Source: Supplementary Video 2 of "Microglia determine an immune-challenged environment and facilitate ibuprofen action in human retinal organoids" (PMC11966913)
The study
The authors add microglia-like cells, made from human induced pluripotent stem cells, to human retinal organoids or to flat cultures of dissociated retinal organoids. They test how an immune challenge and the anti-inflammatory drug ibuprofen affect these cultures. POLY(I:C) is an immunostimulant that mimics viral infection by activating toll-like receptor 3.

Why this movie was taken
It is the POLY(I:C) condition of a set that also has an untreated control and POLY(I:C) plus ibuprofen. A dissociated retinal organoid culture at about week 20, with microglia precursors added about 10 days earlier, was filmed live after 24 h in 50 µg/mL POLY(I:C). The microglia-like cells express tdTomato (shown in white on black); the retinal cells around them are not labelled. Single panel. Confocal z-stacks, 20x objective, 37 °C, one per minute for 20 min (20 frames); how the stacks were flattened is not stated. No clock is printed. Scale bar 50 µm.

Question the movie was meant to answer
How do the microglia-like cells and their processes behave over 20 min after 24 h of POLY(I:C)?

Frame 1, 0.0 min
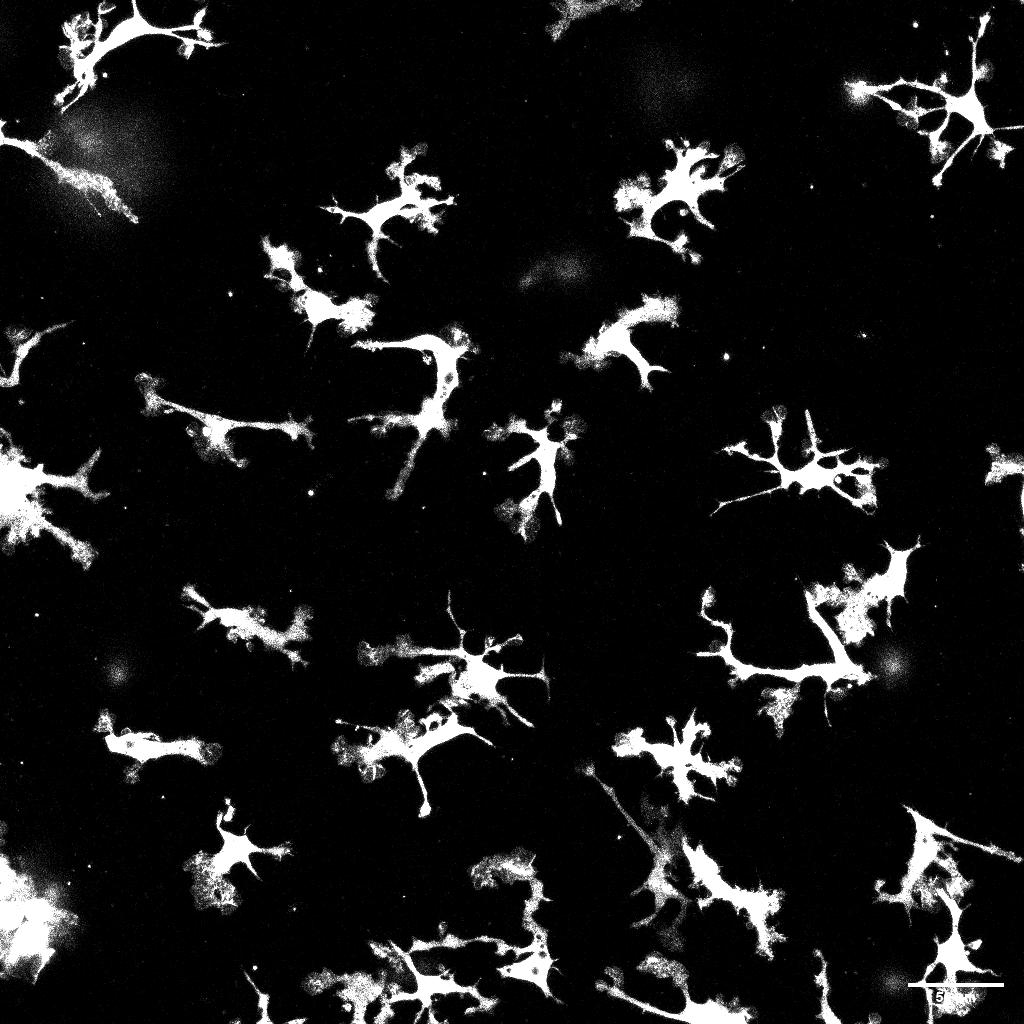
The microglia-like cells, the retina's resident macrophages in this model, have settled among unlabelled dissociated retinal cells, and tdTomato filling their cytoplasm reveals only their own shape. Microglia normally survey tissue by extending and retracting actin-driven processes, sampling neighbours and taking up debris while the soma stays largely in place. Here, POLY(I:C) has mimicked viral double-stranded RNA for 24 h; in other work, TLR3 signalling through TRIF drives interferon and NF-κB responses, which can reshape microglia. The movie probes how mobile their processes are in that challenged state.

At this moment the cells are neither rounded nor finely ramified. Most have a thick or elongated body with a few stout arms, roughly 50–80 µm from tip to tip, and many arms end in broad, faint, ruffled sheets that look like lamellipodia, beside thin filopodia-like spikes. The sheets are dim probably because they hold little cytoplasm. Several bodies contain dark, round, tdTomato-free spaces, possibly vacuoles or phagosomes. Most cells keep apart, though some touch, and large bright masses at one edge may be clusters. The shapes suggest active membrane exploration, but one frame shows no motion, and without the untreated control they cannot be attributed to POLY(I:C).

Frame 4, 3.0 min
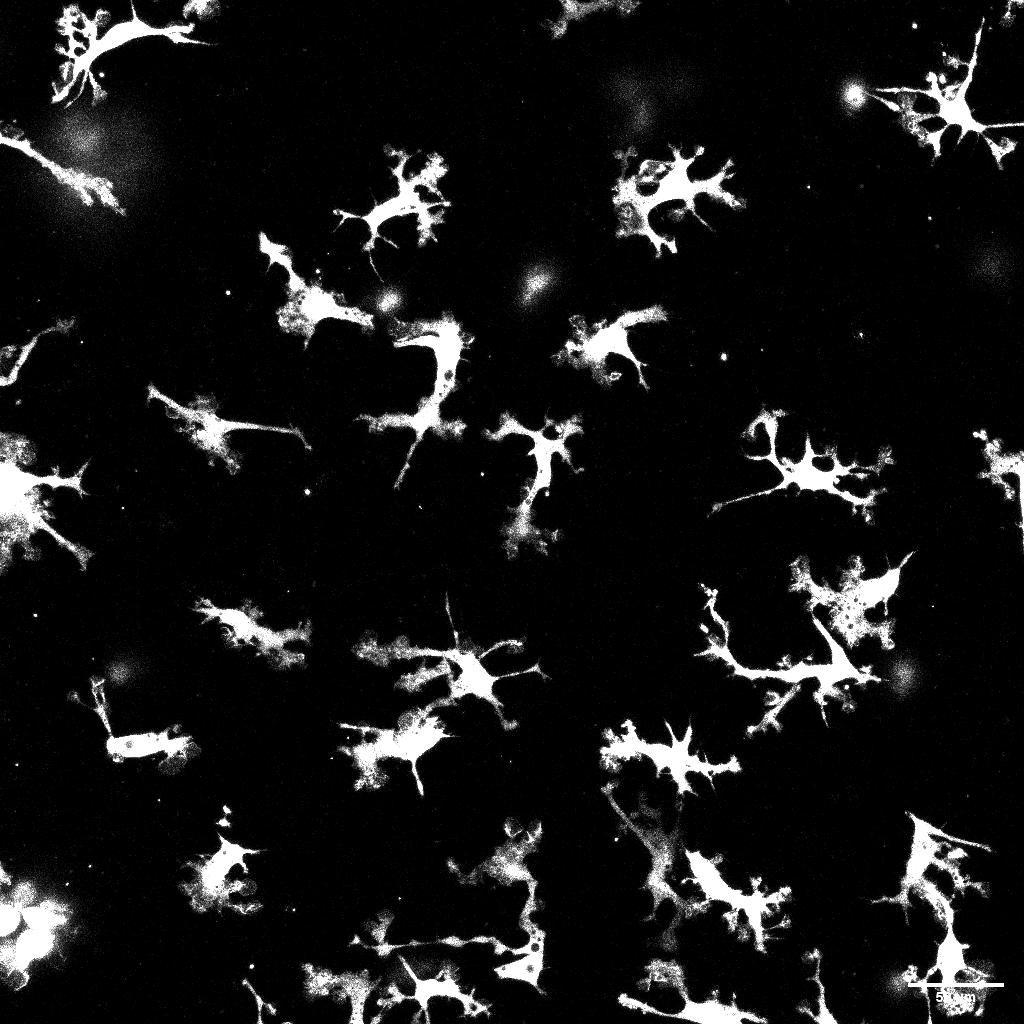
The microglia-like cells are actively probing their surroundings: within three minutes most rebuild their outer processes while their bodies barely move. This supports the earlier reading of the faint sheets as lamellipodia, since they spread, fold and withdraw from minute to minute, as expected of branched-actin ruffles. Extension and retraction can occur in one cell: the cell with a short, thick body draws out a thin branched process to about 30 µm while its other end pulls back nearly 20 µm by 2 min, before new sheets open there at 3 min. Near the lower left, a cell's upper arm parts from its tdTomato-positive tip by 2 min, leaving a piece about 10 µm across.

Near the centre, one cell's ruffled arm meets the arm of its C-shaped neighbour at 1 min. They separate by 2 min, and the neighbour's arm has shortened by roughly 20 µm by 3 min. This could be contact repulsion, which modelling of the mouse retina suggests spaces microglia (PMC8608893), but a spontaneous retraction or overlap at different depths could look similar. Right of centre, another straight arm whose tip touches a neighbour's ruffled sheet shortens from about 40 to 27 µm, a second possible case. The C-shaped cell keeps its dark vacuole-like spaces, so they outlast the fast edge remodelling. POLY(I:C)-challenged cells are therefore clearly motile, though whether more or less than untreated ones remains open.

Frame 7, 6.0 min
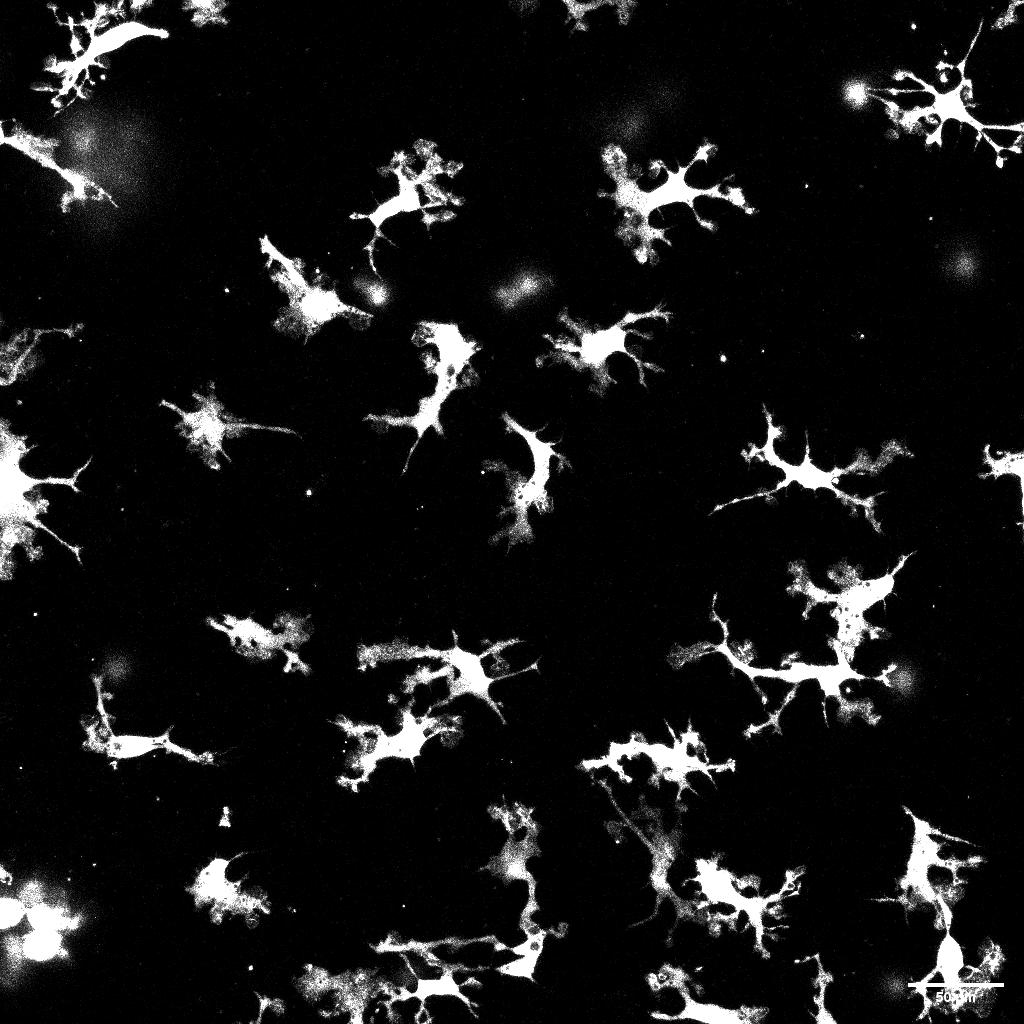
The microglia-like cells now redistribute protrusive activity around their outlines, so individual cells change shape in minutes while most bodies stay near their places. The T-shaped cell near the centre loses its upper right arm and tapers its left one; from 4 min a sheet spreads from its lower flank, leaving the cell bow-shaped. Probably Rac/Arp2/3-driven actin assembly moves to a new site while contraction withdraws old arms.

The C-shaped cell's upper arm keeps shortening after separation, but it still ruffles at its flanks. Right of centre, the straight arm that had touched its upper neighbour's sheet also keeps withdrawing, from about 27 µm to a stump near 10 µm, while that neighbour narrows its sheet into a thick arm that follows the stump down and rests on the lower cell by 5–6 min. One partner thus retracts while the other advances. If the touching is real and not overlap in depth, contact does not repel both cells equally.

Near the lower left, the cell that parted from its tdTomato-positive tip pulls its body further away, while the piece stays put. It may be a shed fragment or a tip tethered by an unresolved thread.

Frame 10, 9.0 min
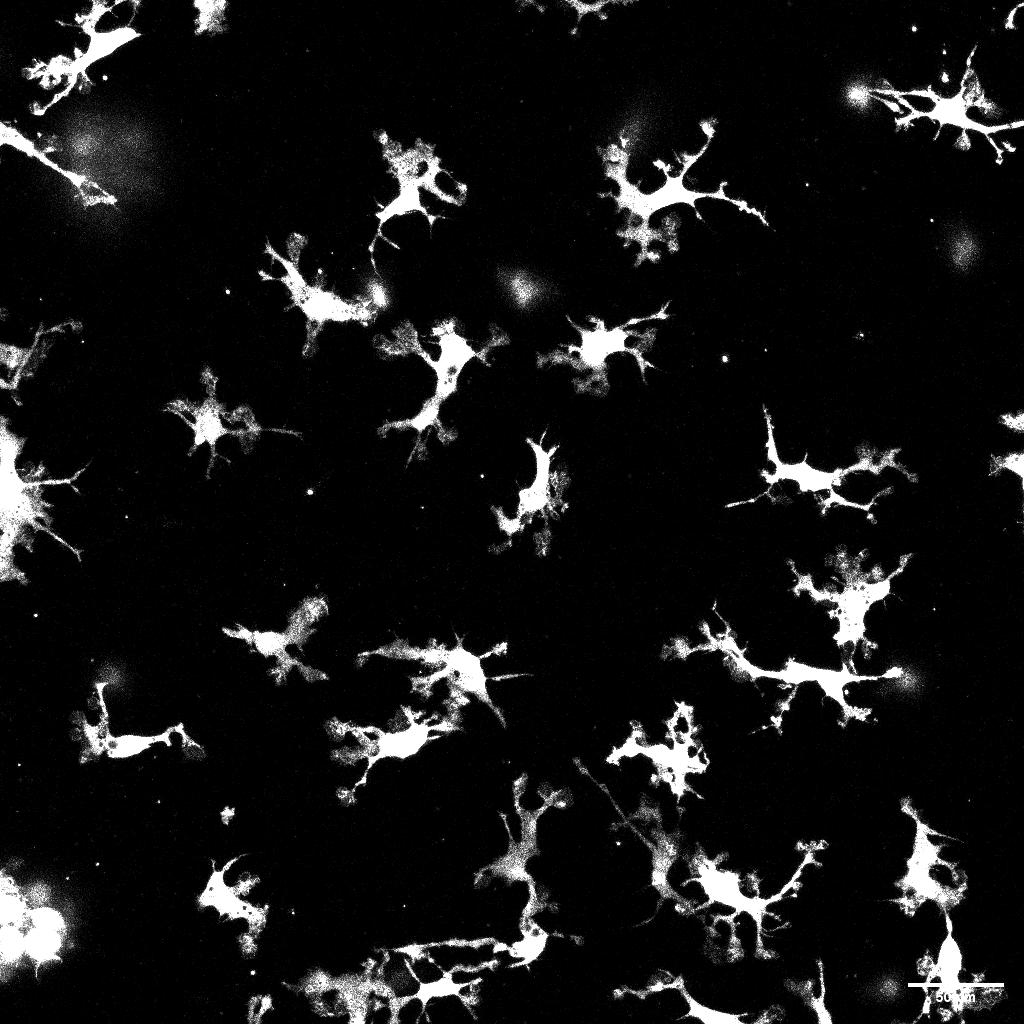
The microglia-like cells keep turning over protrusions, and some broad sheets now consolidate into discrete arms. The C-shaped cell, whose upper end had been shortening since its neighbour separated, reverses: a sheet emerges there at 7 min, and by 9 min two fans flank that end. Its withdrawal was therefore local and temporary, and its vacuole-like space persists. Left of centre, a compact cell spreads a sheet that narrows into a lobed arm roughly 30 µm long, probably as branched actin is reorganised behind the advancing edge.

Not every process turns over equally fast. The small star-shaped cell keeps its long thin process almost unchanged while a sheet unfurls along its base, so that process may have a steadier core, perhaps microtubules.

Upper left of centre, one cell's arm broadens onto a blurred tdTomato-positive body that another cell's thin process also approaches. This could be sampling, but the blur suggests different depths, and no engulfment is visible.

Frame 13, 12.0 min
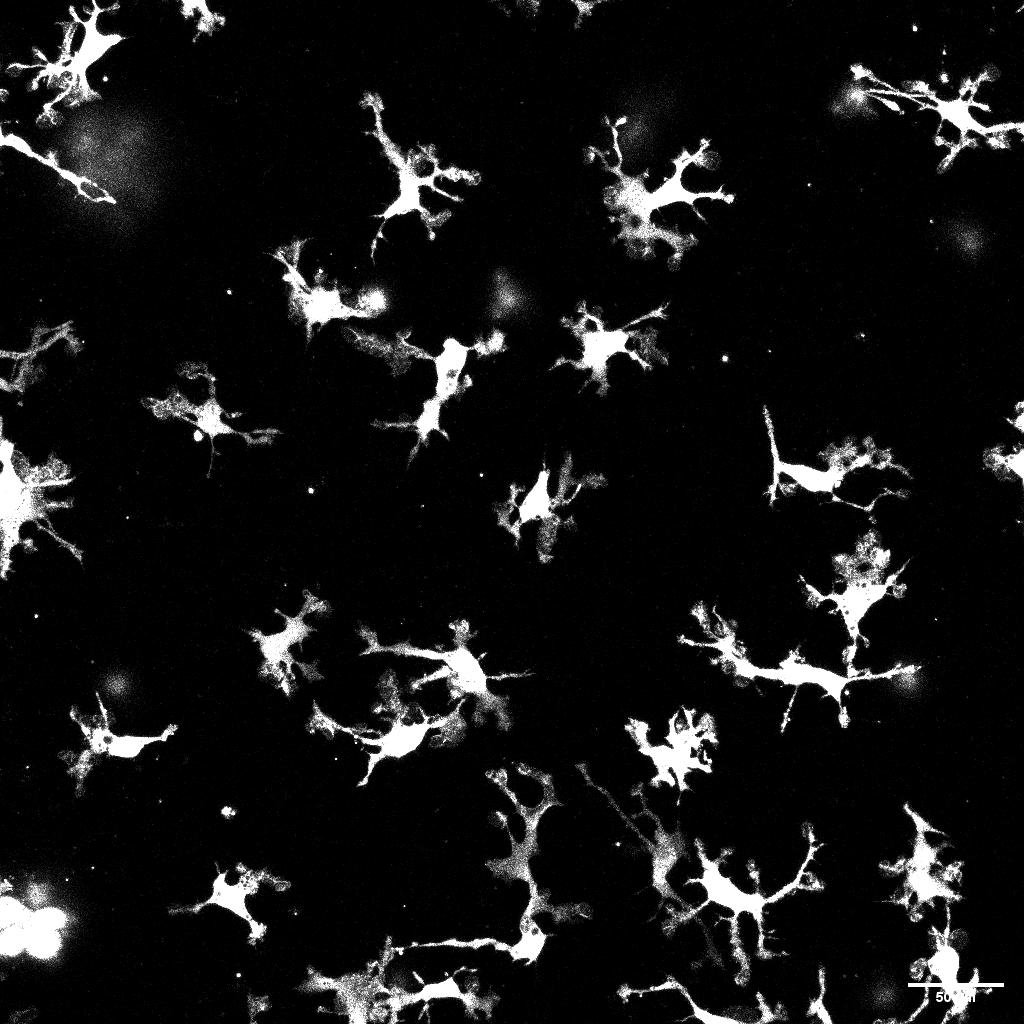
The microglia-like cells keep converting sheets into arms and pulling old arms back, still with little body displacement. Above centre-left, a broad sheet narrows into a single arm of about 40 µm. The bow-shaped cell shortens its bright ends into a compact wedge while faint sheets on its flank become finger-like lobes, probably because contraction returns cytoplasm to the body as actin assembles elsewhere.

Process lifetimes differ within one cell: right of centre, a cell withdraws a lower process of about 20 µm within two minutes while its straight upper spike persists. By contrast, the star-shaped cell's long process, which I called steadier, now shortens, thickens and forks, so any stable core there was temporary. By 11 min that cell's body also draws off a very bright particle, about 5 µm across, that had lain within its outline since the start. The particle stays where it was, so it may be debris lying against the cell, or cargo left behind.

The arm resting on the lower neighbour thins to a narrow bridge without letting go, favouring adhesion, though overlap in depth remains possible. The blurred body beside another arm sharpens into a bright knob. It keeps its place as the arm reaches it, which favours a separate object coming into focus over swelling of the arm tip; engulfment is not shown.

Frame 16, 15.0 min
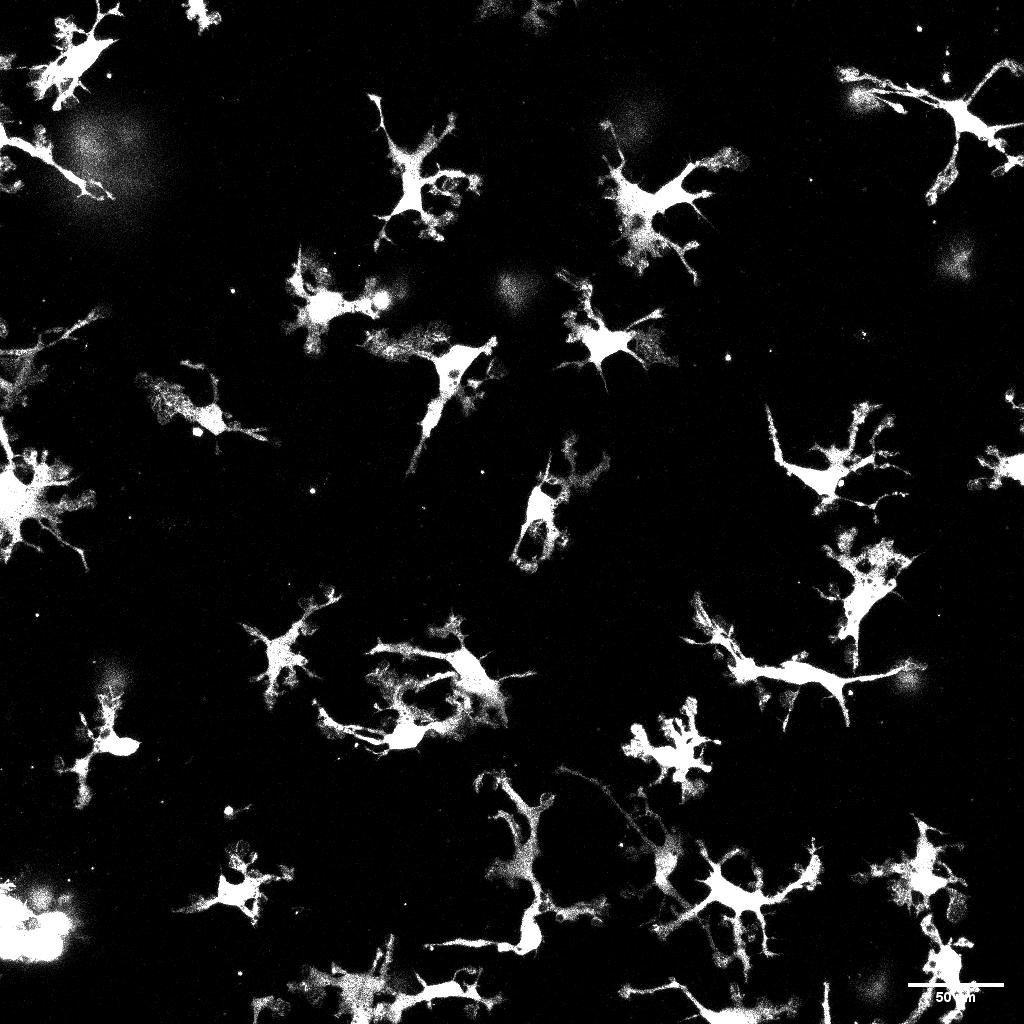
The microglia-like cells still turn over protrusions without slowing, growing arms while withdrawing others. The top right cell lengthens a downward arm by about 20 µm in three minutes. In the lower left, a cell retracts its thick rightward arm by a similar length and ruffles at other sites, leaving its body in place, as expected if contraction and actin assembly are controlled locally. The piece left by the other lower-left cell rounds up and, from 13 min, puts out a thin process about 10 µm long. It therefore still remodels its own cytoskeleton, whether it is a nucleus-free fragment or still tethered out of sight.

The former bow-shaped cell withdraws its left lobes, and by 14 min a new downward arm stands beside its older lower lobe; their tips meet by 15 min around a tdTomato-free space of about 12 by 15 µm. It could be wrapping an unlabelled cell, since that is roughly the size of one cell body, but tips overlapping in depth would look the same.

The straight spike right of centre persists while its cell's ruffled end splits into branches. The bright knob stays outside its neighbouring arm, with a dark rim between them, so the two are distinct. The bridging arm now stops a few micrometres short of the lower neighbour, weakening the case for lasting adhesion.

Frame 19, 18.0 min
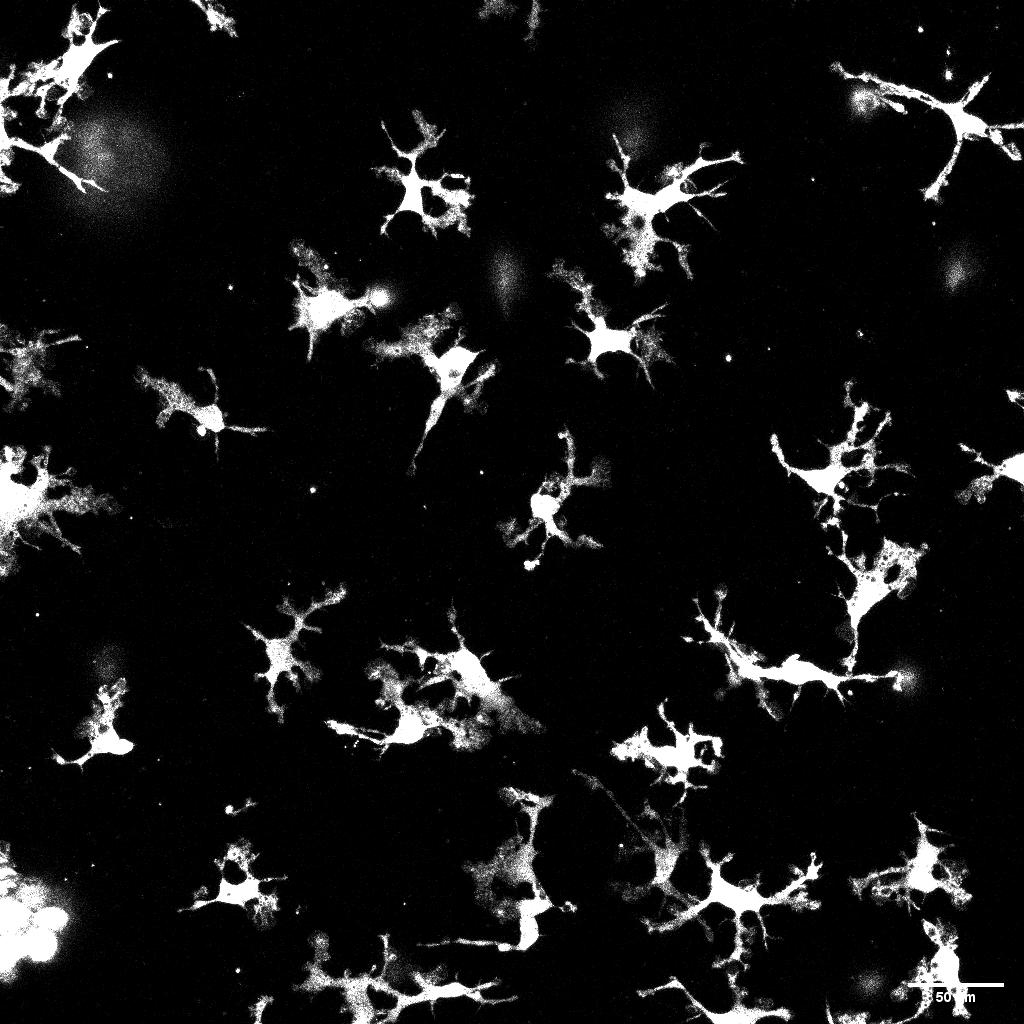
The microglia-like cells dismantle some processes that looked settled, so even arms lasting many minutes remain provisional. Near the centre, the former bow-shaped cell parts the tips of its ring by 16 min and spreads them into separate, ruffled processes by 17 min, and its body looks rounder. That weakens the wrapping idea: the loop probably came from exploratory arms meeting or overlapping, although brief contact with an unlabelled cell is possible.

Right of centre, the straight spike I called persistent keeps its length until 17 min, then shortens by about 15 µm within a minute and becomes blunt-tipped. Contraction after loss of tip adhesion could explain so abrupt a change. The cell below sends a thin process up to it, while its lower arm, apart from the next neighbour at 15–16 min, touches it again by 17–18 min. Contacts are thus broken and renewed, though overlap in depth remains possible.

Two cells show cup-like shapes. Upper left of centre, the arm beside the bright knob forks at 16–17 min, its two prongs flanking the knob, then the fork narrows by 18 min. In the lower left, the cell that left the piece closes its processes around a round unlabelled space of about 10 µm that has sat beside its body in the same place since about 10 min. A space that stays fixed while the arms change suggests a real object, perhaps an unlabelled retinal cell. No uptake is visible in either.

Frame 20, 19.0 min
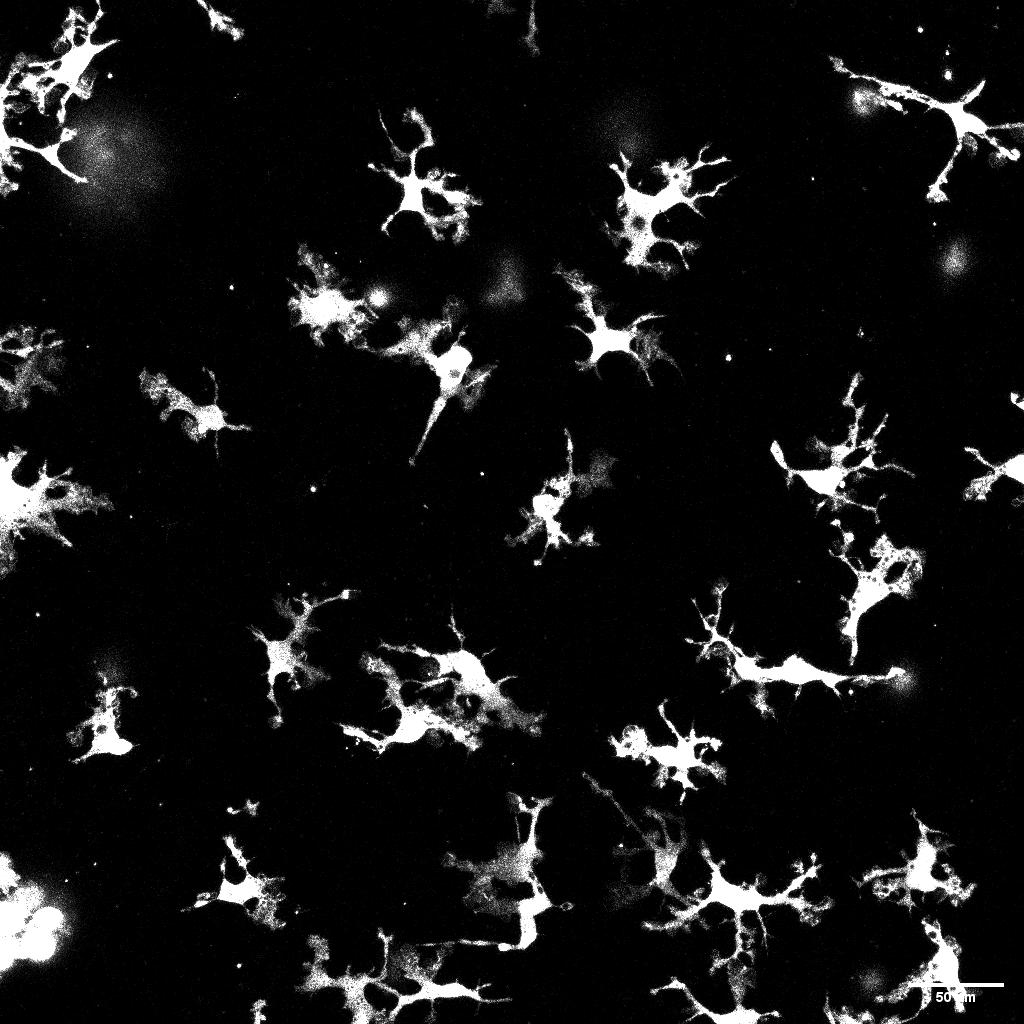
The microglia-like cells keep breaking and remaking contacts to the last minute, behaving like surveying cells that mostly hold their places. Right of centre, the cell with vacuole-like spaces loses both apparent links: its lower arm ends about 5 µm short of the neighbour it had rested on, and its upper process no longer runs continuously to the cell above. This argues against lasting adhesion, though a small depth shift could mimic so narrow a gap.

The lower-left cell opens its curled processes into a hook whose longer prong points toward the piece it left behind, while a ruffled sheet at its other end spreads further. The 10 µm space stays in place between the prongs, so an unlabelled object may still lie there, but the cell has not taken it up.

Upper left of centre, a cell pulls in its arm and spreads a sheet, while the bright knob stays where it was. That confirms a separate body, cupped briefly and then released. The star-shaped cell does the reverse, spreading a rounded lobe over the bright particle it had drawn away from.

Over 19 minutes, POLY(I:C)-challenged cells sustain vigorous process turnover. About half the bodies end within 10 µm of where they began, but about a third shift 20–28 µm, partly by changing shape. Whether POLY(I:C) altered any of this cannot be read from this condition alone.

